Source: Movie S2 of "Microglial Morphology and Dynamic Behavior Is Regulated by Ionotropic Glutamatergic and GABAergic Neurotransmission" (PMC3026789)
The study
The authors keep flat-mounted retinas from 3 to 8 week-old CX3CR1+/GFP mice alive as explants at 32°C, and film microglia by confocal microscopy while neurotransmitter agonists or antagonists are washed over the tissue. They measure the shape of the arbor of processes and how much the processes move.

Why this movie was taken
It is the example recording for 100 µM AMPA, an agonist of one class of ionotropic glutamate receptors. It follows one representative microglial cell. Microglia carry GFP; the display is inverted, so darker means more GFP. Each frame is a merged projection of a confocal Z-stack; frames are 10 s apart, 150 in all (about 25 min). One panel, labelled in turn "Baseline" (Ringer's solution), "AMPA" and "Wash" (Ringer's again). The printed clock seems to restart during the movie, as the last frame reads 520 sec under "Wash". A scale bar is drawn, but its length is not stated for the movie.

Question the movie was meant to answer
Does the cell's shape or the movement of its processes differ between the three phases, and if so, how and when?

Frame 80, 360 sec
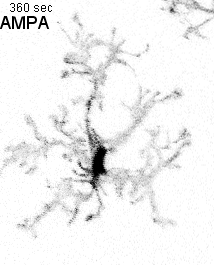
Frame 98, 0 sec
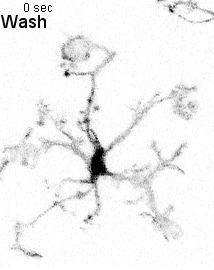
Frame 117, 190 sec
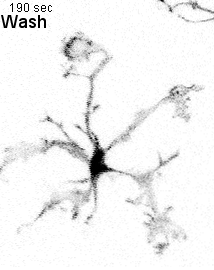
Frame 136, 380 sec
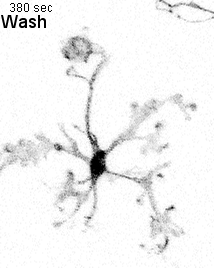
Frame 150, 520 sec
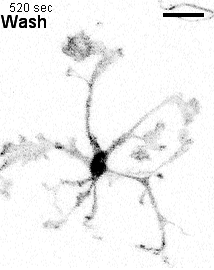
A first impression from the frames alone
A round disc forms under AMPA, goes from rim-dense to filled, and outlasts other sheets. Dense patches at 300-310 sec of AMPA become a round disc by about 410 sec. GFP is concentrated at its rim through early wash, then the disc fills more evenly and develops a scalloped edge late in wash. The lower fan dissolves while this disc holds its place, so it is not simply a generic lamella. Inference: a cup or sheet over an unlabelled round object, with the change from ring to filled disc marking closure over the top; a stalled spread lamella is the alternative.

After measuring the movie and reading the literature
Microglial tip may cup a round object
In one retinal microglial cell, a process tip spread into a thin round patch about 15 micrometres wide near the end of AMPA treatment, gained a dense rim, and was then covered by a brighter layer that crept in from one side during wash, which resembles a cup closing over a round object, although no object was labelled and no depth slices are available.

The test that would decide this finding, separate Z-slices showing two layers with a dark gap, cannot be run: only maximum projections exist, and nothing but the microglial GFP is labelled. What follows concerns one disc in one cell.

The event is real in the pixels. Dense bars appear at 300-330 s of AMPA at the upper pole, and a faint sheet becomes a round patch by about 410 s. Until about frame 110 it still shifts, by about 7 px, and grows. After that it holds its centre within about 2 px for 400 s, at about 15 um across by the bar of Fig. 3A.

Its rim is at first about twice as bright as its core. From frame 118 to 136 the core doubles while the rim stays level, until the two match. A bright layer enters from the left, and the dim window shrinks from half the disc to about a tenth, its last remnant at the top. Signal elsewhere rises 6.5% at frames 115-118, so part of the rim's jump may be global, but it does not rise with the core, and soma sharpness is flat. Focus is therefore an unlikely cause.

A cup closing over a round object explains the order of events. I give it 0.5, against 0.42 for a lamella that thickens from its edge inward. For the lamella: the patch moved and grew early, a rim-dense episode also occurs in the non-round left fan (2.32 at frame 120), and no void marks the site in baseline. Nothing travels to the soma, so completed phagocytosis is below 0.1. The object, its identity and any role of AMPA are untested. "Outlasts other sheets" is narrowed: 2 of 4 sheet regions keep most of their shape, this one best.

None of the five other movies shows such a disc in the frames viewed. None is AMPA alone, so this is no test of repetition.

The source paper prints the disc in Fig. 3A but the legend and the passages read do not discuss it. The nearest known work, opened, is PMC4568951: process cups and lamellae covering photoreceptor somata within 10-15 min, often reversibly, in degenerating retina. Reversible envelopment of somata without uptake is also known in prion-infected slices (PMC12782555). What remains new, if enclosure is real, is a ramified cell without inherited degeneration, a larger target, and no transport. It is a modest lead: the original Z-stacks should be looked at.

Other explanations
1. A flat lamella on a curved surface, or a stalled sheet that thickens from its edge inward, with nothing enclosed. FOR: early drift and growth, rim-dense episode in the left fan (2.32 at frame 120), other sheets in the same cell, stalk signal falling steadily (49 to 21) as if material flows outward; projection cannot separate thickening from a second layer. AGAINST: long-held round outline, sharp directional boundary. 0.42.
2. Macropinocytic or ruffle cup around fluid. FOR: ring then filling. AGAINST: large and slow for that. 0.05.
3. Focus, drift or display change. FOR: a 6.5% rise elsewhere at frames 115-118. AGAINST: soma measures flat, core doubles when the rest does not, sideways boundary. 0.03.
Cause is a separate question: AMPA came before the disc in one cell, but the covering happens in wash; there is no matched untreated recording, so an AMPA effect cannot be told from chance.

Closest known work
Nearest, opened: PMC4568951. GFP microglia in retinal explants at 32 C, maximum projections: process cups extend across photoreceptor somata, often repeatedly and reversibly; lamellipodial processes also engulf without a defined cup; contact, engulfment and transport take about 10-15 min. Same: cup or sheet at a process tip, tissue, time scale, method. Differs: rd10 degeneration, outer nuclear layer, labelled targets, transport seen. Left as new, only if enclosure is real: a ramified CX3CR1+/GFP cell without inherited degeneration, a larger (about 15 um) footprint, and no inward transport within the movie; its retinal layer is not stated.
PMC12782555 (opened): reactive microglia in prion-infected brain slices reversibly envelop neuronal somata, often without phagocytosis. Differs: reactive cells and body-to-body contact.
PMC4916329 (opened): microglial processes wrap axons swollen by overactivity. Differs: axons, cortex.
PMC5770428, PMC9674339, PMC7250868: search results only, not opened.

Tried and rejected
Frame-difference splice check invalid through 8-bit wrap and not repeated. Early circle fits (frames 82-102) locked on to neighbouring processes. Disc detector gave many false hits and is not used as a negative. Looked for a baseline void at the disc site: a round gap exists (frames 30-36) but lies to the right. Focus shift judged unlikely. Withdrawn from the first version: that the disc was stationary for about 9 min, that closure runs to the stalk throughout, and that the rest of the cell shows no change at all.

